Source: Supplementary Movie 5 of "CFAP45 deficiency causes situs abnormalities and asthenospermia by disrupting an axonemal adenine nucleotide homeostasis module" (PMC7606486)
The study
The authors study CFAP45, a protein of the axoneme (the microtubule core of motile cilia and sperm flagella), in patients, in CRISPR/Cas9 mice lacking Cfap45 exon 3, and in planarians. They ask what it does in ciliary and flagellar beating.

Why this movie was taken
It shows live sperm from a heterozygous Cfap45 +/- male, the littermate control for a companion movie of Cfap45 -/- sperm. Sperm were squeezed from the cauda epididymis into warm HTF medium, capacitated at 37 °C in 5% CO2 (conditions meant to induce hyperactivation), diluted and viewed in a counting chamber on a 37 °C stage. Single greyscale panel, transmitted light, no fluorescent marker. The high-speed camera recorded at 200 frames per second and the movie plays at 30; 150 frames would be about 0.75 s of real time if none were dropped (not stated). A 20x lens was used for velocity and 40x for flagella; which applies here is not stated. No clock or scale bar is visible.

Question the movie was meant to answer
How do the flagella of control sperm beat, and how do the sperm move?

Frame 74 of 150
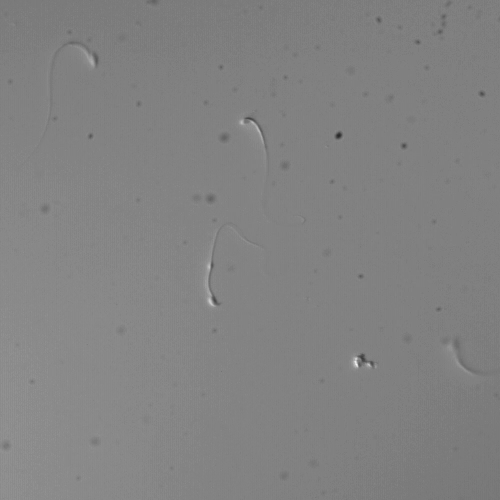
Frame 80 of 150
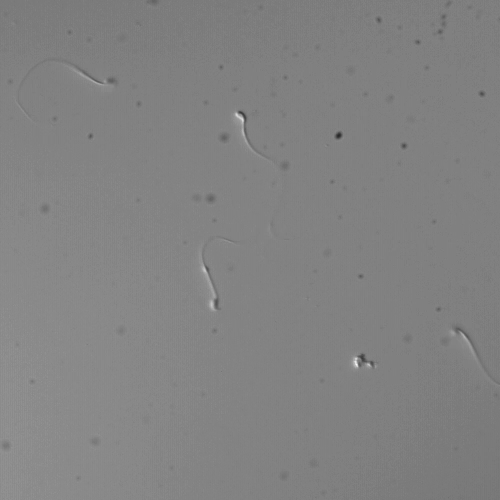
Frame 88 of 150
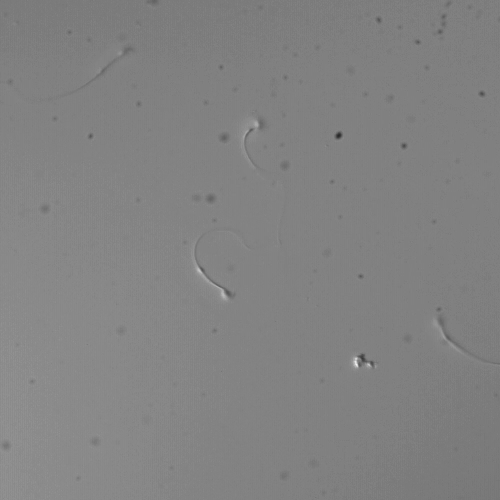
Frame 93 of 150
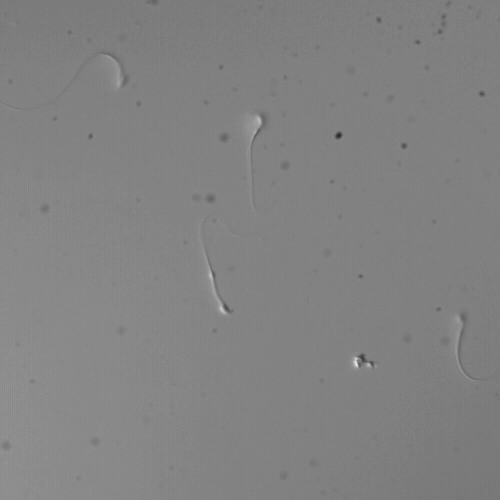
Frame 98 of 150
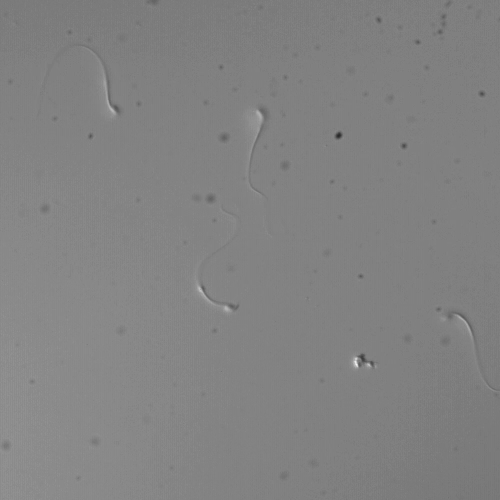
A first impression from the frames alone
The cell turns least during its most one-sided, fastest beats. Frames show: with reverse bends near the head almost absent and favoured bends arriving about every 50 ms between frames 66 and 96, the midpiece heading changes by only about 40-50 degrees from frame 64 to 108, against about 140 degrees from 108 to 150, when reverse bends are stronger. Simple expectation: greater asymmetry should turn a cell faster. Inference: a full reverse stroke may reset the flagellum so that the next favoured stroke can rotate the cell, or the early beats may have too little amplitude to produce torque. It suggests turning depends on stroke depth and the whole waveform, not just on proximal bias.

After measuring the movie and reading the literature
Weaker tail swings briefly slow one sperm's turning
One control mouse sperm, spinning almost in place, turned more slowly for about a fifth of a second while its tail stayed curved to one side but swung much less; a fluid model says the lost swing, not the one-sidedness, is what matters, but this is one episode in one cell.

What came out against the idea, or could not be tested: this is one episode in one cell. A second cell could not be measured reliably, no comparable cell appeared in two other movies, and contact with a neighbour could not be excluded.

The lower central sperm spins almost in place, turning about 350 degrees between frames 8 and 147. I tracked its head and the droplet at the end of its midpiece through all frames, and traced the flagellum.

The reader's angles are right: 52 degrees for frames 64-108, then 144 for 108-150. The contrast is overstated, because the midpiece swings tens of degrees each beat and the chosen frames sit at different phases. Moving the first window by seven frames either way gives 65 to 130 degrees. Averaged over a beat, the well-traced front of the tail turns 35, 31, 46, 41, 19, 31, 39, 35 degrees per 15 frames. A slowdown remains, mainly around frames 68-98. With the partly interpolated tail included it looks longer, starting near 53.

In that stretch, favoured bends near the midpiece came faster (9-11 frames apart rather than 14-17) and reverse bends nearly vanished. But only two of the three fast beats turned the cell little; the fastest turned it 42 degrees. Another slow cycle (53-67) was not fast. Mean bend rose slightly while swing fell by about 40 percent.

That combination is the explanation I favour. A static bend does not turn a swimmer; a travelling bend riding on it does, and amplitude enters as a square in theory (PMC10004597). A fluid model fed only the traced shapes gives a slow middle epoch. Swapping swing and mean shape between phase-matched epochs shows that, in the model, the lost swing makes the difference, whichever tail length is used. The model underpredicts total turning, and it does as well with isotropic drag, so the hydrodynamic mechanism is not tested. Per-beat correlations with swing are weak. Cause is inferred, not shown.

The neighbour's tail overlaps or touches at about frames 78-89. Little-turning cycles began earlier and the cell turned well during overlap, so contact is unlikely to be the sole cause.

The source paper uses this movie to show high-amplitude control bending, without time-resolved turning. Tethered human sperm already show rotation poorly related to mean curvature (PMC5680276), and spinning of non-rolling mouse sperm is described (PMC4354980). What remains is a modest example of known mechanics.

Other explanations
1. Endpoint phase and midpiece wobble. For: 45-frame windows range 65-130 deg with start frame. Against: a beat-averaged slowdown remains in the 100 px and whole-tail measures. As full explanation 0.15; as contributor to the 52/144 contrast, near certain.
2. Interaction with the neighbouring tail. For: tails overlap or appear to touch at about frames 78-89 and lie close at 94-98, within the slow stretch. Against: two cycles of 3 deg (53-78) precede visible overlap, and 42 deg was turned during it (78-87). Depth is unknown and contact may have shaped the waveform; untested. As main cause 0.12; as contributor 0.3.
3. Tilt or partial roll of the beat plane, reducing projected swing. For: distal contrast fades in frames 61-75. Against: head and midpiece stay sharp and the hook keeps its side, so no full roll. 0.1.
4. Changing surface attachment. The cell advances little, so tethering is possible; no change in attachment is visible. 0.05.

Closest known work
NEAREST: PMC10004597 (opened): RFT for a flagellum with static curvature C0 and travelling amplitude C1; at fixed C0, mean rotation falls as C1 falls, as C1 squared. Same principle, already stated; differs in being theory plus axonemes carrying beads.
PMC5680276 (opened): tethered human sperm; rotation velocity varies in time and correlates weakly with average curvature (R 0.13) but strongly with second-harmonic intensity (R 0.91). Same: mean curvature does not set turning rate. Differs: human, tethered; I did not test the second harmonic.
PMC4354980 (opened): non-rolling mouse sperm circle or spin, with asymmetry the probable primary determinant of path radius. Same cell type and behaviour; no slowed-turning episode in the passages read.
LEFT AS NEW: only the example, one spontaneous shallow-beat episode with slowed turning in one mouse sperm.
PMC11809349, PMC8249298: abstracts only.

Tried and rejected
First head tracker, wrongly seeded, locked on to the droplet. First flagellar tracer looped back on itself. Per-beat RFT correlation rejected as a test of drag mechanism: isotropic drag does equally well. First swap of mean and swing used windows not matched in phase (0.29 against 3.44 deg/frame); replaced by peak-matched windows and three tail lengths. Turning scaling with mean bend rejected: r -0.07 per heading cycle (rate), 0.15 per favoured-bend cycle. Asymmetry x amplitude squared only weakly related. Tracking two more cells failed or was unreliable.

